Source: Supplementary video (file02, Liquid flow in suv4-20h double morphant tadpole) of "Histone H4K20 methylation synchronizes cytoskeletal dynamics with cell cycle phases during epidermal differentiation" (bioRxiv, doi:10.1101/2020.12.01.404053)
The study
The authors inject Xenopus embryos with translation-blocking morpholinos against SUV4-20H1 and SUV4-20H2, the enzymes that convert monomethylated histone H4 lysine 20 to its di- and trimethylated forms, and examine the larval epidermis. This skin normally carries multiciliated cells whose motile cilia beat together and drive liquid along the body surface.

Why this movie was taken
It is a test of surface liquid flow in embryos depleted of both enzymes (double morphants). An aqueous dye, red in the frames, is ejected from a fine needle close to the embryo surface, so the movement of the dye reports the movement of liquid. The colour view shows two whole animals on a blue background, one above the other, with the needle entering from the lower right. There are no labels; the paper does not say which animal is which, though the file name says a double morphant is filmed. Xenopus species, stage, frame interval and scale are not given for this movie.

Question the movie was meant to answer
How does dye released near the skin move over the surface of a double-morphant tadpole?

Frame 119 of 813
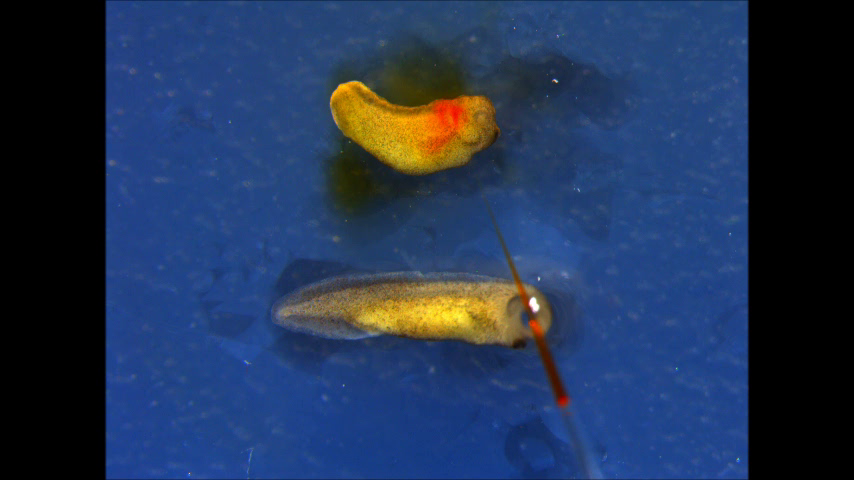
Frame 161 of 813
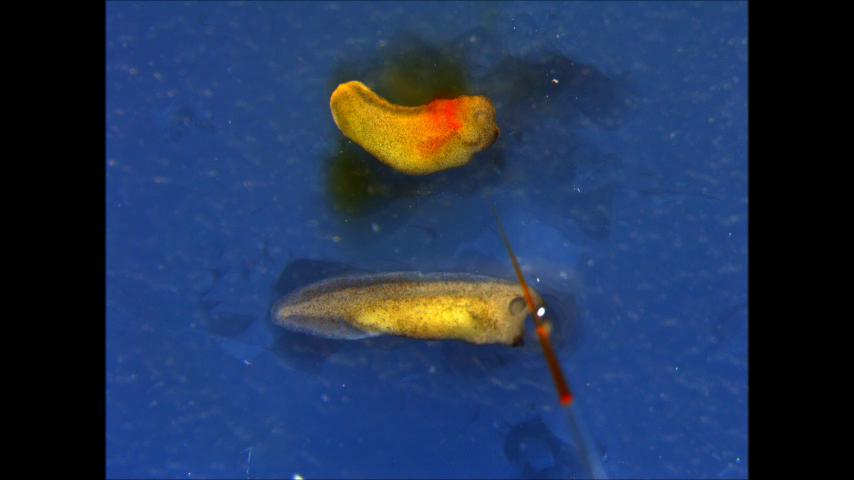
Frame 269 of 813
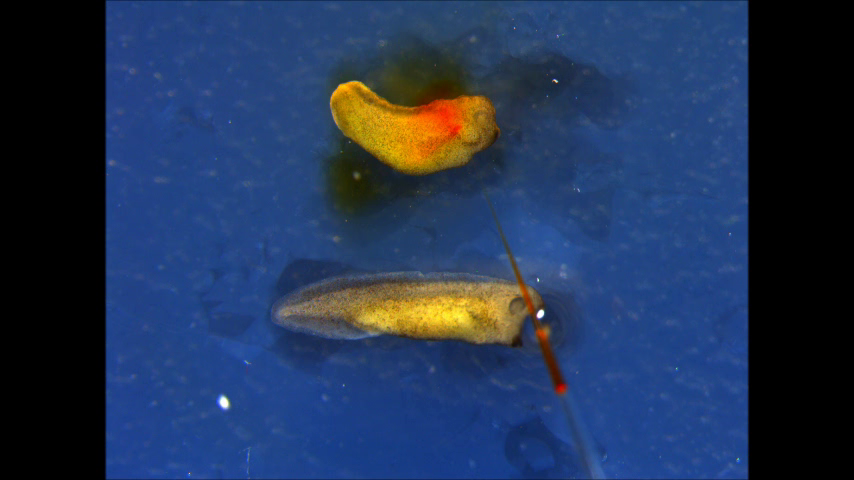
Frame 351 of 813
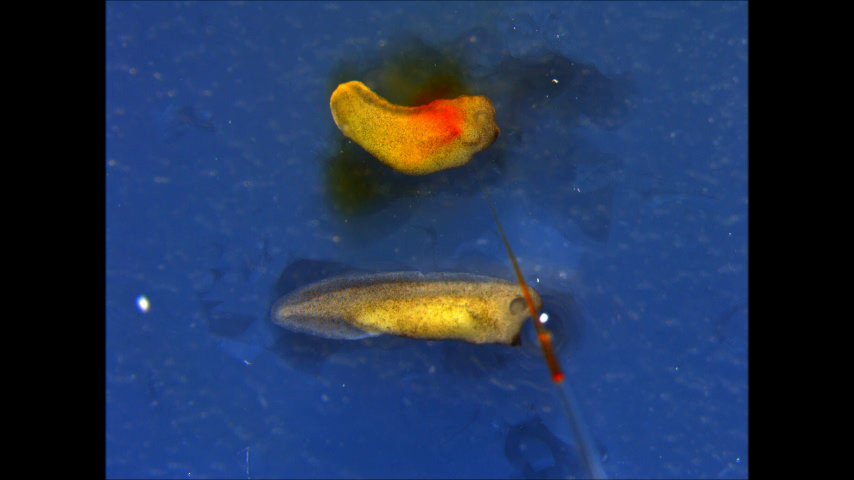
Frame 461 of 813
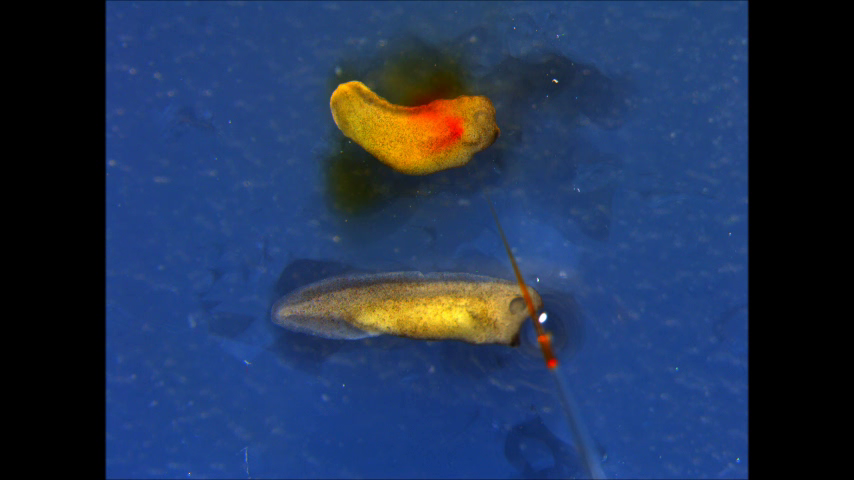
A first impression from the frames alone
The retained dye forms two arms, a dorsal band and a ventral-tailward lobe, as expected if it drains off a convex flank in both directions. From about frame 115 the patch is not a simple blur or a one-way streak. One arm runs along the concave back, another points to the belly and tail, and the tailward margin between them looks notched. The shape survives later doses placed at slightly different heights. Normal skin flow should favour the tailward-ventral arm only. If the animals lie on their side and are seen from above (inferred from the side profiles and the meniscus around the needle), gravity points away from the viewer, so sinking dye would slide off the flank crest both dorsally and ventrally. That would explain both arms without cilia and weakens the reading of the ventral lobe as residual ciliary drive. Two local ciliary paths, or the summed history of high and low doses, could also make this shape.

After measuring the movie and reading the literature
Forked dye patch: dosing or runoff, not proof
On one frog embryo presumed to have few working skin cilia, released dye slowly forms one arm along the back and one towards the belly, both creeping tailward; where each puff lands and runoff over a rounded side may both shape the fork, and this film can neither separate them nor show whether any cilia still push.

Untested first: gravity, cilia and dose height cannot be separated in this film. No animal was turned, no cilia were stopped, dye density is unknown, and low doses came only after high ones.

Normal tadpole skin drives liquid head to tail (PMC7616087). Here dye is puffed behind the eye of the upper animal, presumed to be the double morphant. The first reader saw a back arm and a belly-tail arm with a notch between, and proposed sinking off both sides of a rounded flank.

The fork is real in this one animal. Against the same animal undyed in the control movie, the notch stays near 0.17-0.19 while the late back and belly arms reach 0.75 and 0.60.

Dosing probably shapes it. The back arm grew strongly after 4 of 4 high puffs (rows 51-56) and little or not at all after 3 of 3 low ones (rows 61-63). A belly-tail streak at the needle's line exists before the first puff, and the control shows the same patch and streak. But the belly arm grew after 7 of 7 puffs, so high and low puffs did not feed separate arms. Apparent back-arm losses depend on the reference region, and puff height is tied to time (rho 0.79). I put dose placement at about 40% as main cause.

Runoff over a rounded flank is the next candidate, about 30%. For it: both arms gained after early puffs, dye crosses the back edge, and older pools lie on the back and belly-tail sides. Against it: the back arm creeps almost straight tailward, nothing spreads headward and nothing spills below the belly during the film.

The tailward creep needs its own cause. Fronts moved 0.09-0.18 px/frame, against 0.73-1.23 in 7 control stretches (about 5 bands), roughly 5 to 11 times slower for most comparisons if time bases match. Residual cilia are possible: some injected sides keep ciliated cells, though others look nearly bare. Bath drift is also possible: 8 of 10 particle segments had a tailward component, often faster than the dye, but their depth is unknown and 9 of 10 also drifted dorsally, against the belly arm.

The paper reports strongly impaired flow, as does its published version (PMC10147948), and the slow creep agrees. Neither describes the fork in passages read. This is a caution about reading one dye film: the belly lobe proves neither remaining ciliary drive nor its absence.

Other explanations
1. Parting and runoff on the rounded flank, with or without sinking (the proposed reading): about 30% as main cause, 50% as contributor. For: both arms gained after early high doses; dye crosses the back edge; older pools lie on the back and belly-tail sides. Against: the back arm moved almost purely tailward, no headward spread, no belly-side spill. Gravity itself untested.
2. Weak residual ciliary flow: about 20% as main cause of the tailward creep. For: same tailward sense as the control; some injected embryos keep ciliated cells (Fig S1A). Against: injected H1H2Mo sides can look nearly bare (Fig 5A, X. tropicalis); cilia not imaged in this animal; dye also crosses the back edge.
3. Bath movement: about 40% as contributor to the creep. For: 8 of 10 automatically tracked drifting particle segments had a tailward component and 9 of 10 a dorsal one, about 0.2-0.8 px/frame; one passed the tail at 0.54. Against: depth unknown, segments may be floaters and not all independent; dorsal drift opposes the belly arm.
4. Compression or pigment artefact: under 3%.

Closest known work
Nearest: PMC10147948 (passages read), the published version of this work, with the same two videos by title and the same conclusion; its flow passages do not discuss patch shape, dosing or gravity. Left as new: only the measured fork, its timing, and the caution about reading it.
PMC7616087 (passages read): head-to-tail skin flow; stage 28 embryos lie on a flat flank. Supports the posture and control direction; no depleted skin or dye.
PMC8233316 (passages read) and PMC12110593 (passages read): bead-tracked skin flow; no dye-shape analysis.
PMC13057974 (passages read): KMT5B follow-up, no skin dye assay found.
PMC5678121 and PMC4015847: keyword look-ups without matches.

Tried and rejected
Rejected on re-check: that the high and low doses separately fed the back and belly arms (the belly arm grew after 7 of 7). Rejected: that back-arm loss after low doses is real (changes with reference). Rejected: a significant height effect independent of time (partial rho -0.40 to -0.69, n=7). Headward and belly-side spill were looked for and not seen. Whole-frame registration gave correlation 0.75 with 2.5 degrees of rotation, usable for flank baseline but not edges. Control speed: 7 tracked stretches gave 0.73-1.23 px/frame, but some overlap, so about 5 bands. Frame intervals are not given; speed ratios assume equal time bases.

